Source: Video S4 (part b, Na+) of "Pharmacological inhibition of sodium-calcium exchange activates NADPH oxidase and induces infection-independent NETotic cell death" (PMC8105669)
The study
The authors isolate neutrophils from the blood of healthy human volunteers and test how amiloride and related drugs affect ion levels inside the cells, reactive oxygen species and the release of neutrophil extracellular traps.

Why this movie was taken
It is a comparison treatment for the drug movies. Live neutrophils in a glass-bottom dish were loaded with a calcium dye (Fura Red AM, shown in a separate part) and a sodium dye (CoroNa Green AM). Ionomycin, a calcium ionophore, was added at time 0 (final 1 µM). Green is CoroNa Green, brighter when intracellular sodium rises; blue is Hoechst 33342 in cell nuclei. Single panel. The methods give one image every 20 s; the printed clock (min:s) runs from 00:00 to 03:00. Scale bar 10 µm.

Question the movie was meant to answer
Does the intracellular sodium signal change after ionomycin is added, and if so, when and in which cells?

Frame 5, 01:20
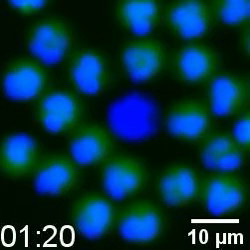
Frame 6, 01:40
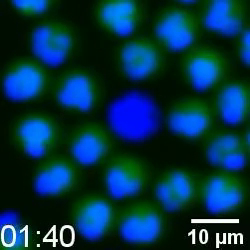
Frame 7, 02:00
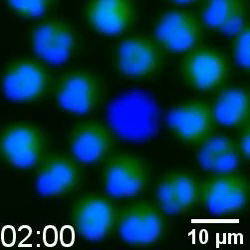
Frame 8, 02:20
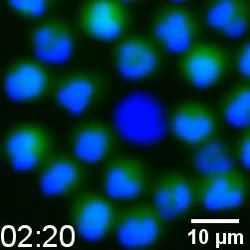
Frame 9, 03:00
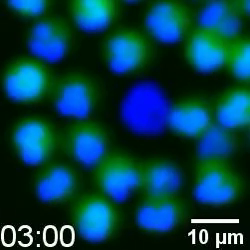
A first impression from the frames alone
A calcium rise shared by the followed cells is followed by a staggered, cell-by-cell sodium rise. Seen: CoroNa Green is flat to 01:20, rises in two cells at 01:40, in a third by 02:00 and in two more by 02:20. By 03:00 it is raised in about 10 of 16 fully visible cells, while close neighbours remain near their starting level. The earlier notes report that Fura Red fell by 01:00 in all stationary cells followed, by similar proportions in early, late and non-responding cells. Inference: each cell's sodium threshold or balance seems to be set downstream of calcium, for example by Na+/K+-ATPase reserve, exchanger abundance or opening of a sodium-permeable channel. Caveats: the dyes are uncalibrated, Fura Red at one wavelength may miss differences at high calcium, there is only one field, and no image is available between 02:20 and 03:00.

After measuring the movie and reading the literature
Sodium rises cell by cell after ionomycin
In one field of human neutrophils given ionomycin, calcium rose nearly together within a minute, while a sodium dye brightened later and at different times in 10 of 16 cells, although the paper reports no significant sodium change.

What cannot be claimed comes first. No blocker, sodium-free medium, calibration, death dye or second ionomycin field is available, so the cause of this sodium signal is untested. Everything below concerns 16 to 18 neutrophils in one field.

Ionomycin carries calcium into cells. In the paired Fura Red movie, all 10 cells with a pre-drug baseline have fallen to 44-52% of their start by 01:00, mostly between 00:40 and 01:00, though several were 7-18% down already at 00:40. Calcium therefore rises nearly together. CoroNa Green, the sodium dye, rises later. With a 10% threshold, two cells have risen by 01:40, two more by 02:00, two more by 02:20, and six first appear at 03:00. At 03:00, 10 of 16 are at least 15% up, the strongest about 1.7-fold, and 4 of 16 stay within 10%. The spread of onsets survives thresholds from 5% to 20%, but the onset assigned to individual cells does not always.

This is not display or focus: background is flat, width is stable in stationary risers, and a larger disc agrees. None of 10 vehicle cells exceeds 1.05 in the same time, and cells given the amiloride analogues do not rise.

The likeliest explanation is sodium entry secondary to calcium overload, by exchange or a calcium-gated channel. The nearest opened paper reports a sodium rise with the same ionomycin dose in prostate cancer cells and proposes exchange. What is left as new is the neutrophil and the unequal onset. Whether the delay is set beyond calcium is open: Fura Red did not predict the rise, but correlations from 10 to 16 cells reach +0.49, the dye may be near its floor, and more brightly loaded cells tend to rise more. Membrane damage is not excluded. Quiet cells should be called 'not yet risen', since the movie stops at 03:00 and skips 02:40.

The source paper states that sodium did not change significantly, citing Fig. S5 and this video. My field average agrees with that up to 02:20 (1.09, p = 0.11) and departs from it only in the last frame (1.30, p = 0.0003). Averaging hides the early risers. Fig. S5 could not be displayed, so it may already show a late drift; Figs. 2, 3 and the graphical abstract do not show ionomycin sodium.

Verdict: observation confirmed in one field; calcium-first order supported; a calcium-independent sodium threshold is inference. It is a new case of a known kind, of modest interest because the authors' own movie qualifies their sentence.

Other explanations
1. Hidden differences in calcium load or local dose set the sodium timing (about 22%). For: the drug is a 100-uL bolus that moves cells at 00:40-01:20; Fura Red may be at floor; Fura Red at 02:20 vs rise gives rho = +0.49 (p = 0.15, n = 10, in the direction of LESS calcium in risers, or of calcium being exported). Against: the Fura Red fall is complete by 01:00 in 10/10 cells; no link to x, y or distance from centre (p > 0.15).
2. Loss of membrane integrity letting Na+ in (about 9%). For: ionomycin triggers NETs. Against: risers keep dye, width and lobed nuclei to 03:00. No impermeant dye, so not excluded.
3. CoroNa brightening without Na+ (pH, volume, dye environment; about 6%). For: uncalibrated, single wavelength; brighter-loaded cells tend to rise more. Against: up to 1.7x at unchanged width.
4. Focus, movement or display artefact (about 3%). For: cells move, and 4-6 risers first appear across the 40-s gap with field shift. Against: six cells cross 1.10 before the gap; stationary cells 1 and 5 show it; background flat.
5. Fura Red crosstalk: not supported; cell 10 red stays 64, 64, 63, 64 while green climbs.
6. Unequal dye loading alone: ratios cancel simple loading, but the positive correlation above counts against dismissing it.

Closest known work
NEAREST OPENED: PMC5045488 (passages). 1 uM ionomycin raises Na+ in DU 145, PC-3 and PC-3M cells with SBFI and ANG-2, and only partially with CoroNa Green; authors propose NCX driven by high Ca2+. Same: ionophore, dose, one dye, direction, proposed cause. Differs: cancer lines, averages in the passages read. Left as new: the same effect in human neutrophils, with unequal onset between neighbours after a nearly common calcium rise.
PMC7506047 (opened, passages): murine neutrophils, sustained Na+ rise with fMLF and transient with C5a; cites about 8.5 mM Na+ rise in fMLF-stimulated human neutrophils; ionomycin used only to calibrate Ca2+.
PMC1217100 (could not be opened; known only from that reference list): thapsigargin-activated univalent cation entry in human neutrophils, a lead.
PMC8371206 (abstract only): TRPM4, Ca2+-activated cation channel, in pancreatic acinar cells.
PMC8105669 (source, opened): states no significant Na+ change.

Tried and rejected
First nearest-neighbour tracker lost mobile cells; replaced by optimal assignment and joint Gaussian fits. Automatic links for cells 2 and 4 failed; 2 was linked by hand, 4 dropped. Scale-bar detections 8 and 9 discarded. Script crash fixed in a check.
Predictors tested and not supported: x, y, distance from centre, displacement, late Fura Red, fractional Fura Red fall, Fura Red at 00:40, 01:00 and 02:20. Brightness at 01:20 correlated (p = 0.02, uncorrected, many tests); the non-circular check with 00:00-00:20 brightness gave the same rho but p = 0.08, so it stays open.
Went against the reading: mean at 02:20 not significant; onset group of single cells changes with threshold; some Fura Red fall before 00:40, so 'calcium between 40 and 60 s' was narrowed to 'complete by 60 s'.
'True non-responders' rejected as unproven. Searches found no single-cell ionomycin sodium record in neutrophils; open titles and abstracts only.

